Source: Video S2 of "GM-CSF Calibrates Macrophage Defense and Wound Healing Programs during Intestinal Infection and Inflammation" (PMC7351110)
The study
The authors examine how the cytokine GM-CSF and innate lymphoid cells affect macrophages, in mouse models of gut infection and colitis, in human biopsy data and in cultured cells.

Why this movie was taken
It is one of a pair comparing control and GM-CSF-primed macrophages. Bone marrow-derived macrophages from mice expressing EGFP under the ubiquitin C promoter (green, a general cell label) were treated with 20 ng/ml GM-CSF (24 h in the methods; a figure legend says 48 h), mixed into a 3D collagen gel and imaged live at 37°C on a Leica SP8 microscope. Control cells received M-CSF. Single panel: a 3D view, with white box and grid lines marking the imaged volume. The printed clock runs from 0 to about 44 min over 77 frames, about 35 s apart. Scale bar 7 µm.

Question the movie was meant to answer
What shape do the treated macrophages have in the gel, and how, if at all, do their shape and position change over time?

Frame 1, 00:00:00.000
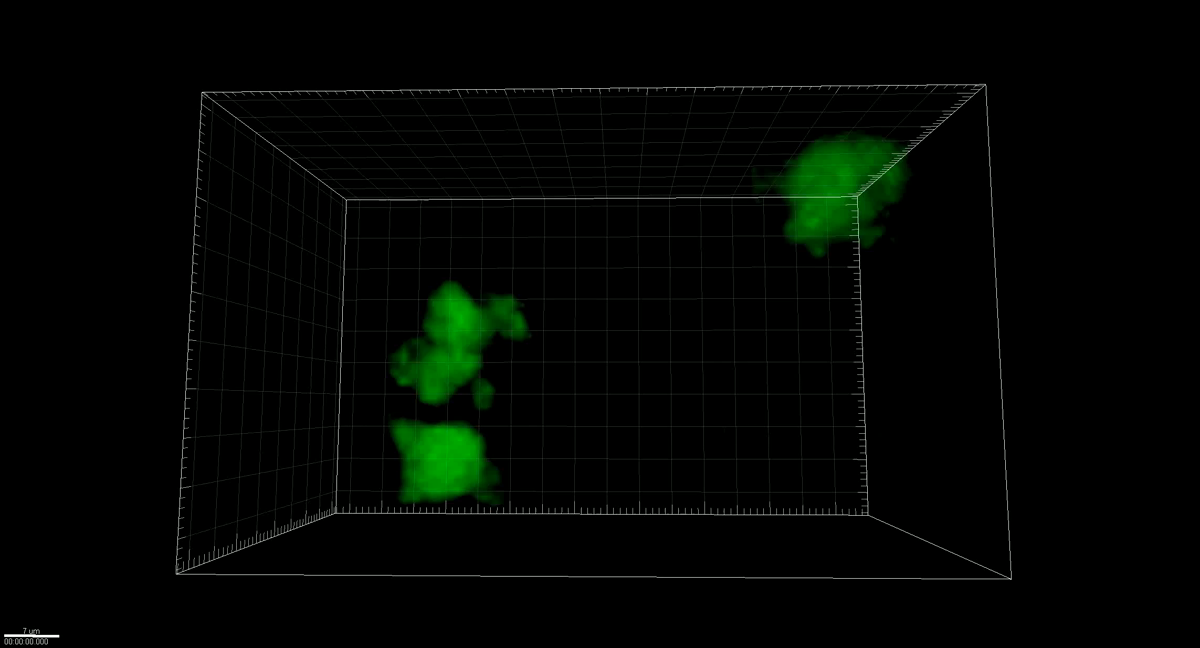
These are mouse bone marrow-derived macrophages suspended in a collagen gel, a rough stand-in for the connective tissue that macrophages occupy in the gut wall. EGFP fills the cell body, so it reports cell shape, not actin, adhesion or activation state. In other work, macrophages in 3D matrices extend actin-driven protrusions, grip or squeeze between fibres, and pull the body along by actomyosin contraction; they can also probe their surroundings without travelling. GM-CSF acts through its receptor, mainly via JAK2-STAT5, and can reprogram macrophages within a day. The experiment asks what shape and movement accompany that priming, presumably the treatment here. The collagen itself is unlabelled.

At the start, the cells are already irregular rather than smoothly rounded. The upper of the two neighbours is divided into lobes joined by a narrower waist, with broad side extensions; it could be one branched macrophage or two touching cells. A small separate piece beside it may be connected by a process too thin or dim to see. The macrophage below is compact, roughly 12 µm across, with blunt corners that suggest short protrusions. A third, at the far corner, is bulky with a ragged edge. One time point cannot show whether these extensions are growing, retracting or stable.

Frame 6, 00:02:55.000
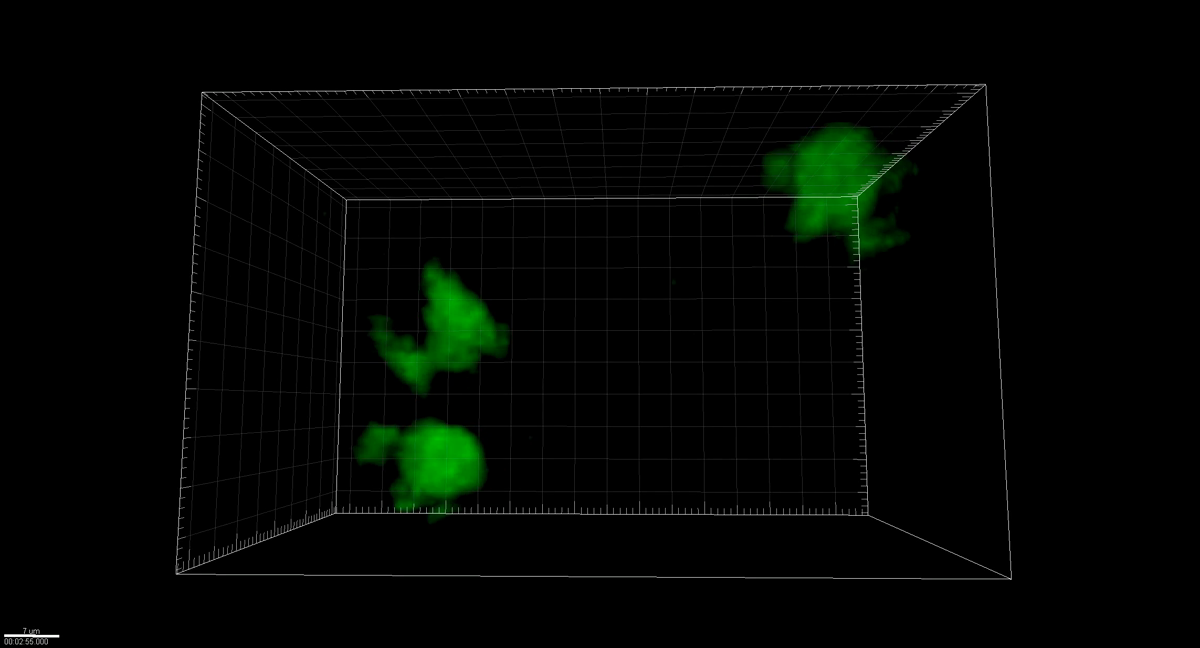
The macrophages are actively remodelling their edges while their cell bodies stay almost in place, so this looks like probing of the gel rather than travel so far. The upper cell draws in the branch on one flank over about two minutes, its waist fills out, and it then pushes out a new pointed tip while the opposite lobe thins into a hooked process. The two lobes merging into one mass favours a single branched macrophage over two touching cells. The small separate piece beside it is gone within 35 s, probably a retracted process.

The lower macrophage loses its blunt corners and rounds up, yet sends out a side lobe that first appears detached, then visibly joins the body and enlarges, so its neck was probably too thin or dim to see. The far cell's ragged edge also keeps changing.

Extensions of several micrometres within a minute or two fit actin-driven protrusion with actomyosin retraction; pressure-driven blebbing could contribute, and EGFP cannot separate them.

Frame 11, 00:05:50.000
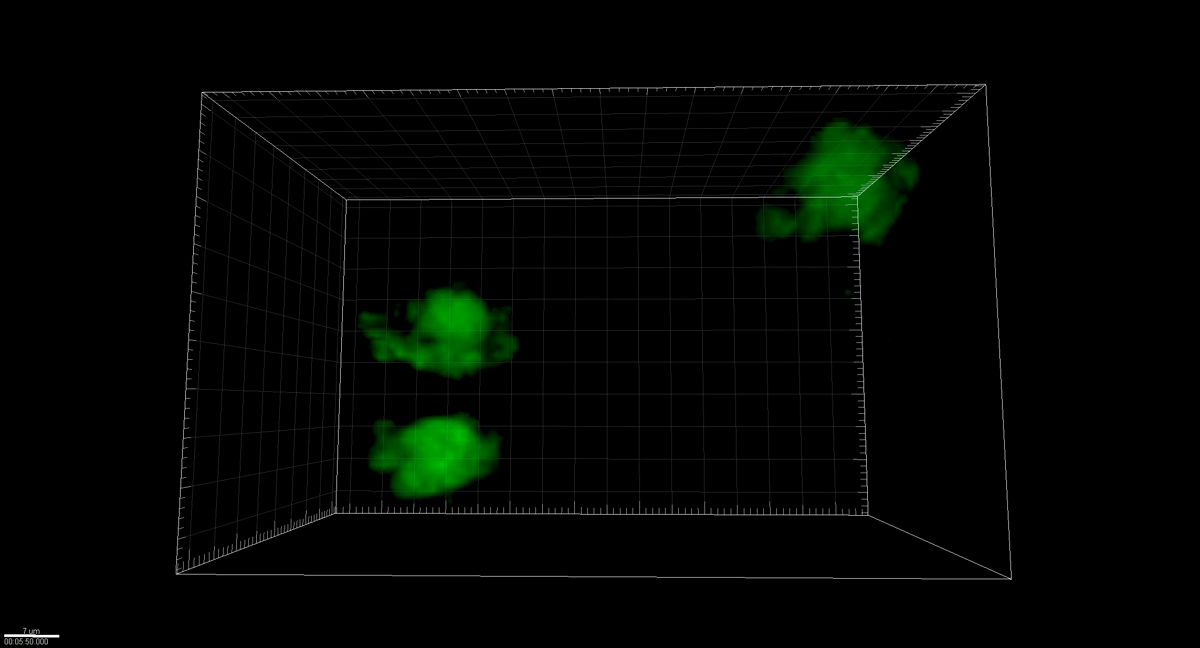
The macrophages keep probing in several directions at once without settling on a front, so their shapes turn over within minutes while their bodies barely shift. The upper cell briefly lengthens its pointed tip, then pulls it back over about a minute, and its body rounds up as cytoplasm returns to it. Its hooked process persists, curls inward on a broader base, then spreads outward again as a ragged arm; a separate foot grows on the opposite flank and gives way to a frilled edge.

The lower macrophage draws its side lobe into a broad flank while extending a slender point on the opposite side, which becomes blunt within roughly two minutes. The far cell retracts one process and pushes out another elsewhere in the last 35 s.

Opposed protrusions probably compete, with local Rac-driven actin assembly offset by Rho-driven contraction, and most gain too little grip on collagen to pull the body. The curling folds could also be ruffles sampling fluid, but no uptake is visible.

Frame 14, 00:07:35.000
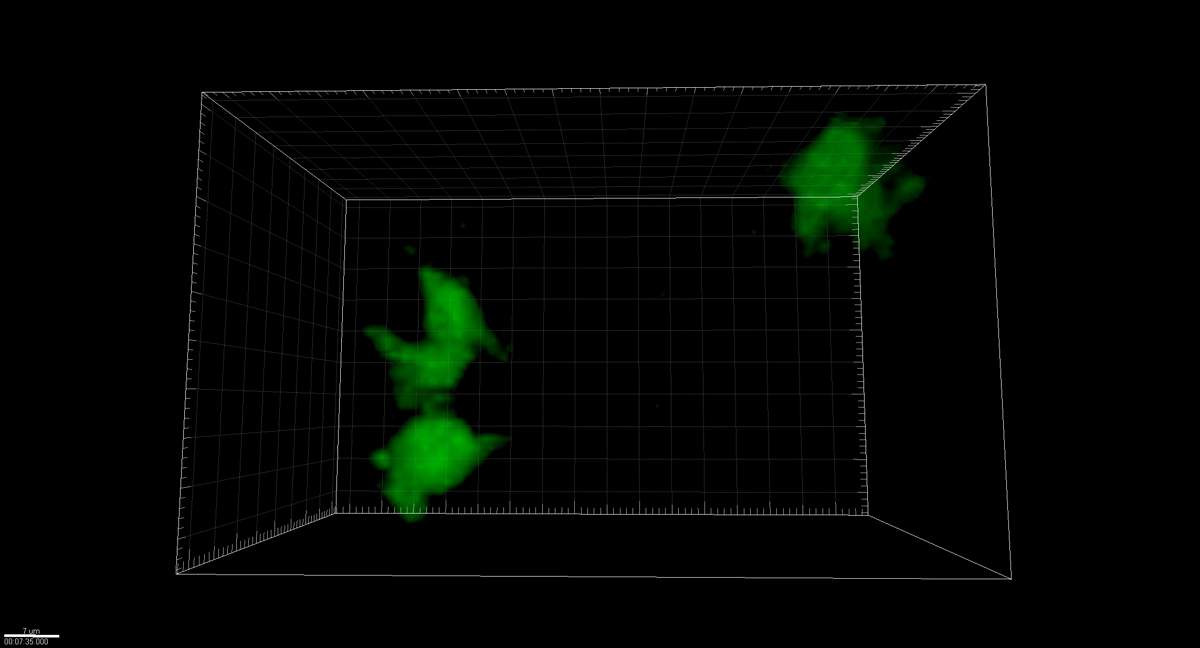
The upper macrophage's body switches from rounded to stretched, lengthening from about 12 to 18 µm along the line toward its neighbour in under two minutes. At 5:50 its long direction still ran sideways along the older arm, so its overall span changes little; the cell turns its reach toward the neighbour. A narrow foot appears first, then spreads into a broad, thin sheet, while the opposite end draws out to a point. Faint EGFP now spans the gap between the two cells, so they may be touching, though they could still lie at different depths. The meeting may be chance probing or attraction to a neighbour's signals; one approach cannot tell.

The upper cell's older side arm persists but tapers, and its frilled flank narrows into a slender process. The lower macrophage shrinks its side lobe to a knob, pushes a foot away from its neighbour and sharpens a flank into a spike. The far cell withdraws one process and extends another on the opposite side.

Stretching at both ends probably reflects actin-driven extension with some grip on collagen, but no cell body has clearly travelled.

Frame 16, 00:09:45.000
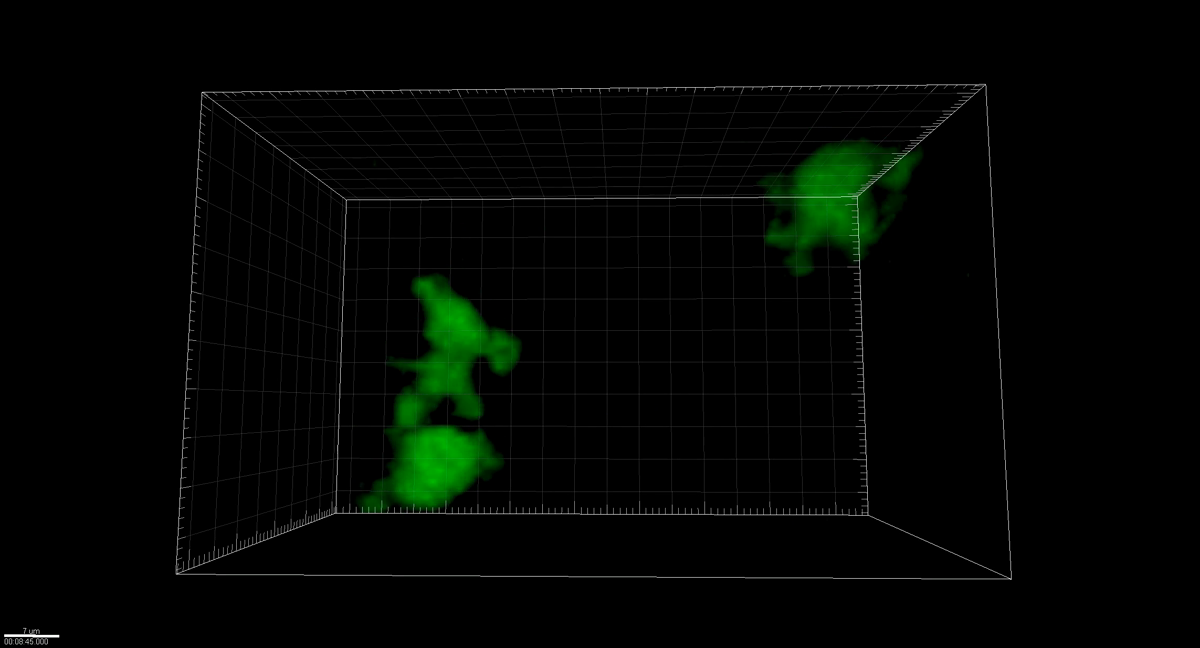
The macrophages swap one set of protrusions for another in just over a minute (the frame's own clock reads 8:45), still without committing to a direction. The upper cell's slender flank process swells within 35 s into a knob about 4 µm wide on a narrow neck, then the neck thickens. Cytoplasm is probably flowing into the tip, by actin-driven spreading or a pressure-driven bleb; EGFP cannot tell which. Its pointed end also becomes a blunt knob, while the older side arm shortens to a thin spike.

The sheet facing the neighbour resolves into two separate legs as the central bridge disappears. One leg still reaches the lower cell, so any contact is being remodelled rather than clearly strengthened.

The lower macrophage absorbs its side knob, draws its spike back into a broad flank and sends a foot outward. The far cell replaces its outer process with several thin ones around apparent gaps. Neither neighbour's body has clearly travelled; the far cell's small shift may just be redistribution.

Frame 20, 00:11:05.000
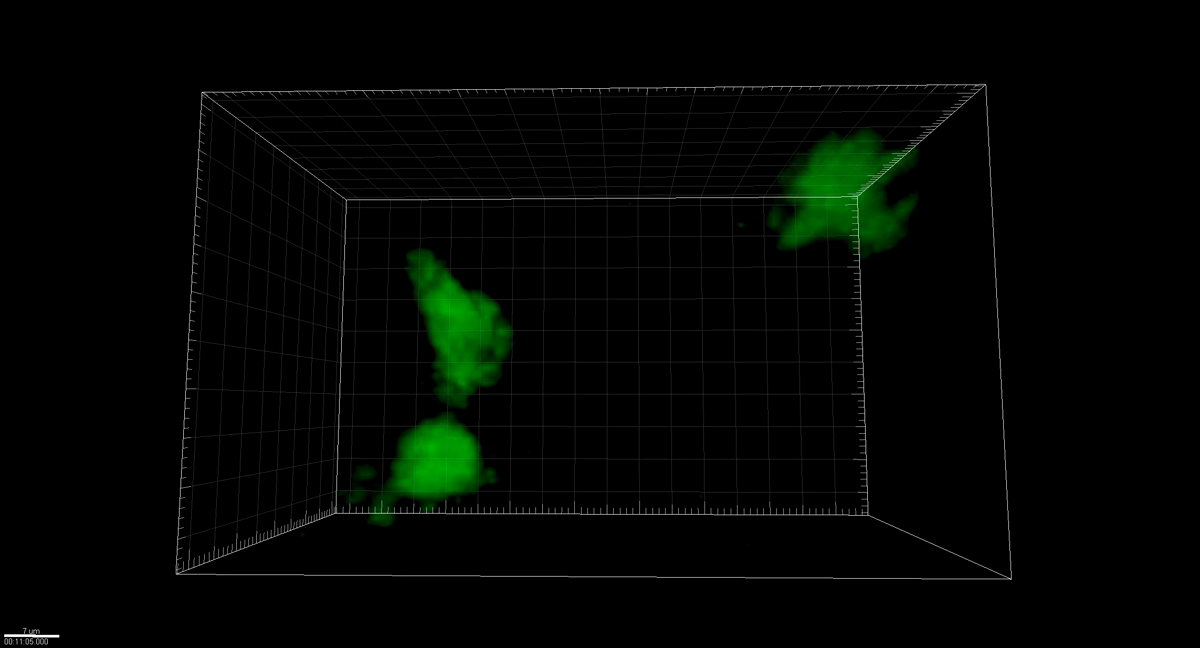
The upper macrophage gathers its scattered protrusions into one long axis, the most polarized shape so far. Its leg toward the neighbour withdraws within 35 s, opening a gap, so any contact was brief and probably weakly adhesive. Meanwhile its opposite end advances about 4 µm in 70 s, forks, then stops and thickens as cytoplasm probably flows in behind it. The flank knob persists for over a minute, then merges into a broad, lumpy edge; the older side arm widens briefly and retracts.

This fits one actin-rich front outcompeting the others while actomyosin draws the sides in, but the body has not followed and the lumpy flank may be a new competing site.

The lower macrophage rounds up, then extends a bump toward its neighbour. Its opposite foot lengthens before thinning into apparent fragments, whose links may be too dim to see. The far cell becomes compact, then puts out arms again, so it is still probing.

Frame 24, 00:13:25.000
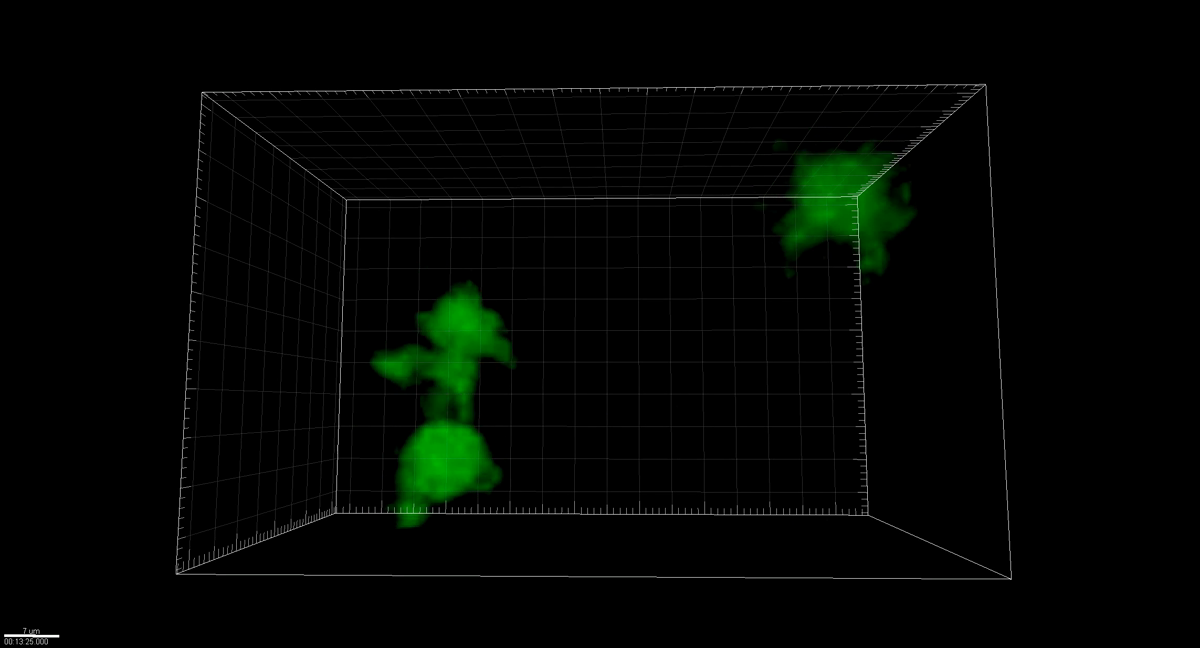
The upper macrophage abandons the long axis it had just formed, so the apparent front did not become a lasting direction of travel. Its leading tip pulls back about 4 µm, while within 35 s a leg regrows toward the neighbour. That leg thins, briefly leaves a gap, then reaches the lower cell again and gains a fainter companion. Repeated reaching may mean attraction or simply a path of easy extension through the collagen; stable adhesion is not shown.

A new side arm shoots from the waist by 12:15, first as a spike and then as a broad-tipped process about 8 µm long, probably as cytoplasm fills an actin-built extension. The lumpy opposite flank opens into a flap, thins and is partly drawn in.

The lower macrophage's apparent fragments merge into a foot, supporting dim connections; it then stretches obliquely and rounds up. The far cell spreads several arms, then withdraws some. The bodies still make little net progress, consistent with competing protrusions and poor or short-lived grip.

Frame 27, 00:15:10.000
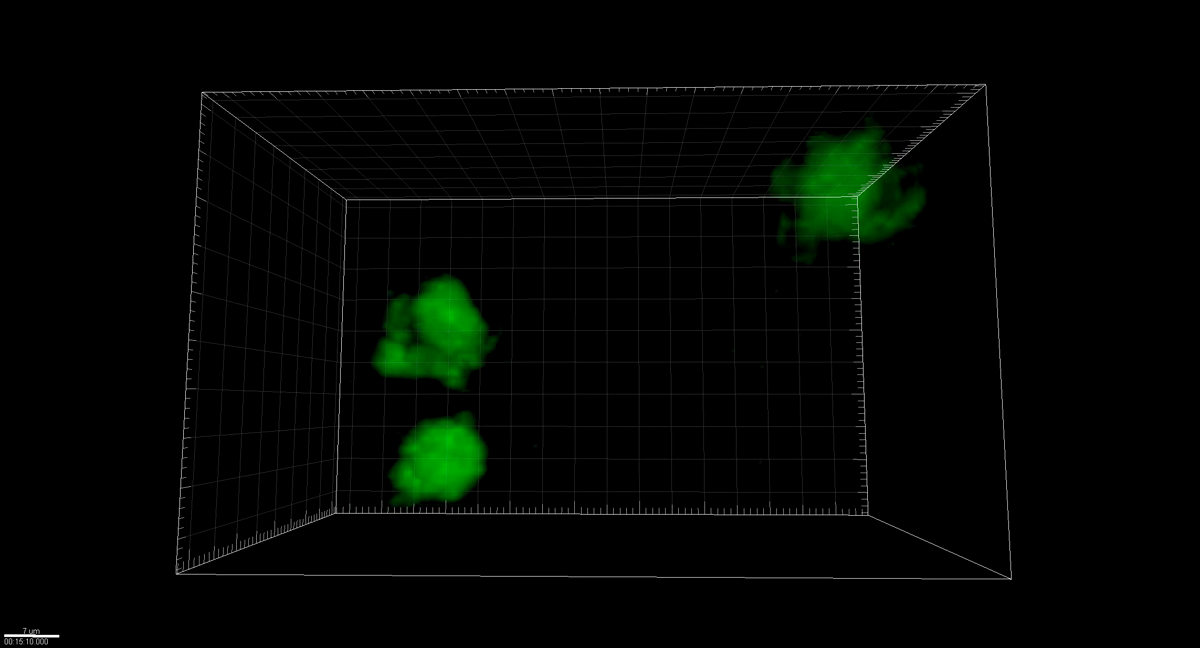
The upper macrophage breaks off its reach toward the neighbour and gathers its cytoplasm into a more compact body. Both legs withdraw within 35 s, leaving a gap of a few micrometres that stays open, so any contact was again brief and is unlikely to have been firmly adhesive. The opposite flank's flap shrinks to a spike at the same time.

The side arm survives, becoming blunt and broad as its base merges with the waist. In the last 35 s a faint sheet rises from its tip alongside the body, partly enclosing a dark space. This is probably an actin-driven ruffle folding back or wrapping around a collagen fibre; it could precede fluid uptake, but no closure or internalized vesicle is visible.

The lower macrophage absorbs its side knob, tapers and retracts its foot over about a minute, and raises small bumps toward its neighbour. The far cell trades its legs for frayed, curved arms. Retraction dominates in the two neighbours, whose bodies hardly shift, so probing still produces little travel.

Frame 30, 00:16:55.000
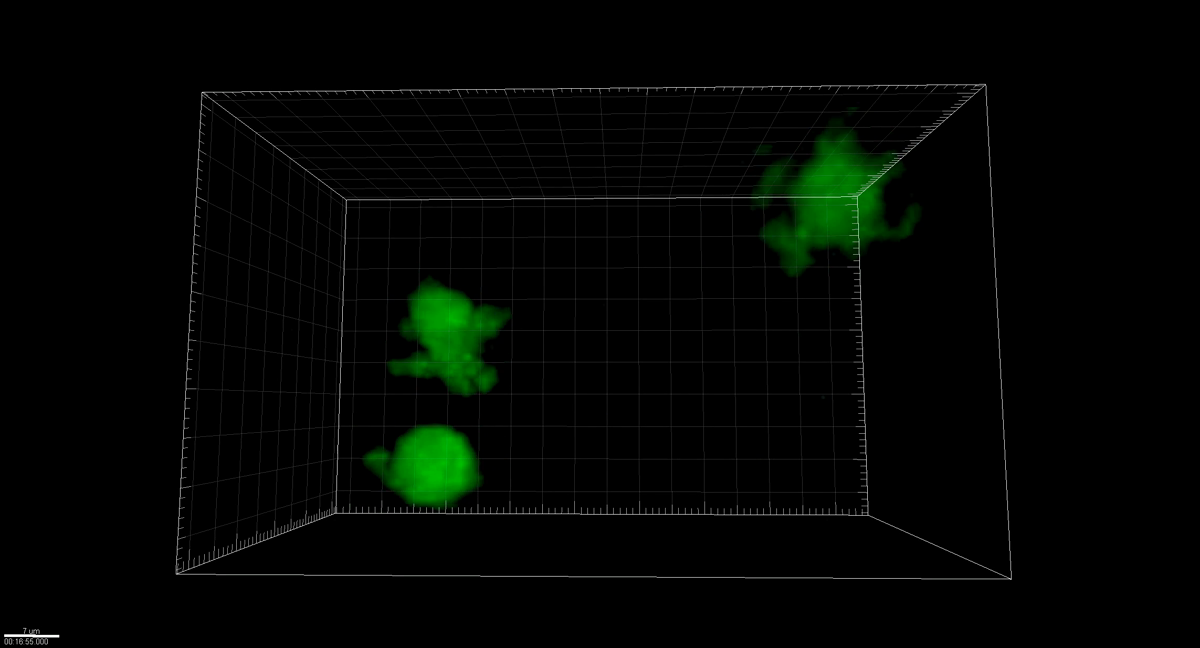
The upper macrophage takes its curved sheet apart instead of closing it. The sheet first broadens and joins the upper body around small dark gaps, but by 16:20 it has opened into two separate arms, and 35 s later the upper arm is reduced to a bump. This weakens the case for fluid uptake here, since no sealed compartment is visible; a transient ruffle or a fold around a collagen fibre fits better.

The cell meanwhile shifts its extensions to the opposite flank, where a spike forks and then thickens into one arm. A foot toward the neighbour lengthens for about a minute but stops short, then merges into a lumpy, forked base as the waist narrows.

The lower macrophage absorbs its bumps and rounds up, its tapered corner replaced by a single process about 4 µm long with a swollen tip. Cortical actomyosin probably suppresses protrusion elsewhere. The far cell spreads broad lobes, then thins them into curved arms. None clearly travels.

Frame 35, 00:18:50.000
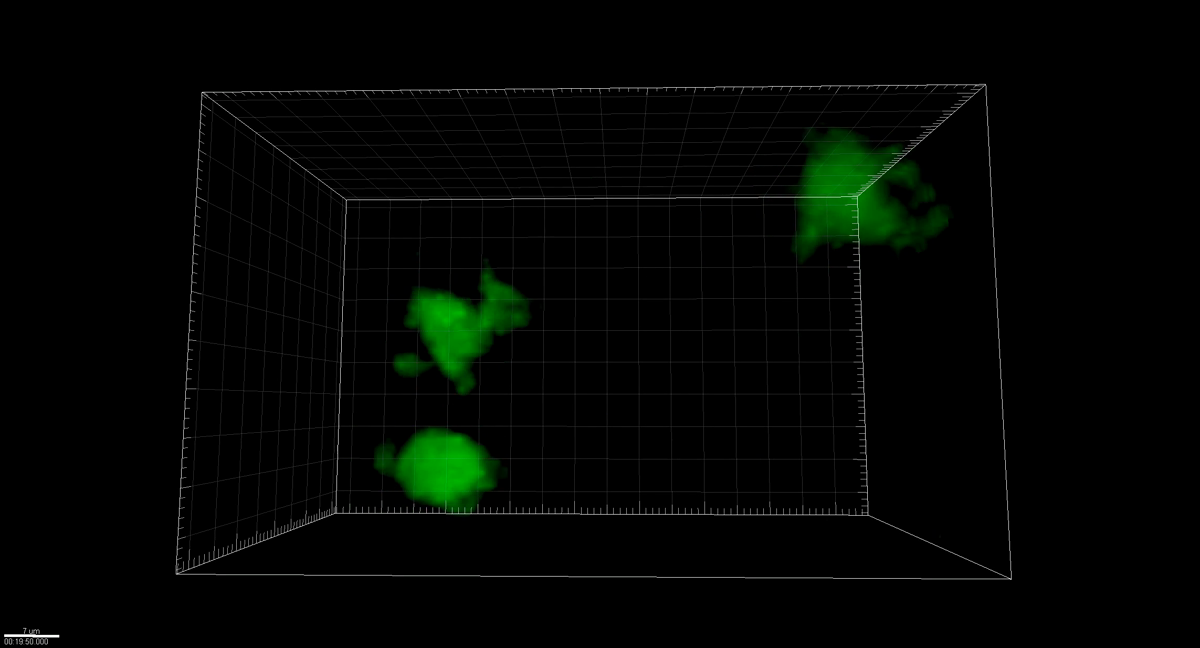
By 19:50 on the frame's own clock, the upper macrophage has cleared its arms and rebuilt them at nearly the same sites. By 17:30 both flank arms are mostly drawn in. The flank that had carried the thickened arm sends one out again by 18:40, and within 70 s it spreads into a fan about 9 µm wide with a pointed tip. The older side arm regrows as a thin spike about 6 µm long, then shortens into a knob on a fine neck. Spike-before-knob fits actin-built extension, with cytoplasm bunching on retraction, better than a primary bleb. Regrowth at old sites may reflect residual Rac activity or paths already opened in the collagen.

The foot facing the neighbour narrows and the gap stays open. The lower macrophage lengthens its swollen process while sharpening the opposite corner, then shortens both. The far cell withdraws its neighbour-facing arms but keeps branched outer ones, a new asymmetry. No body clearly travels.

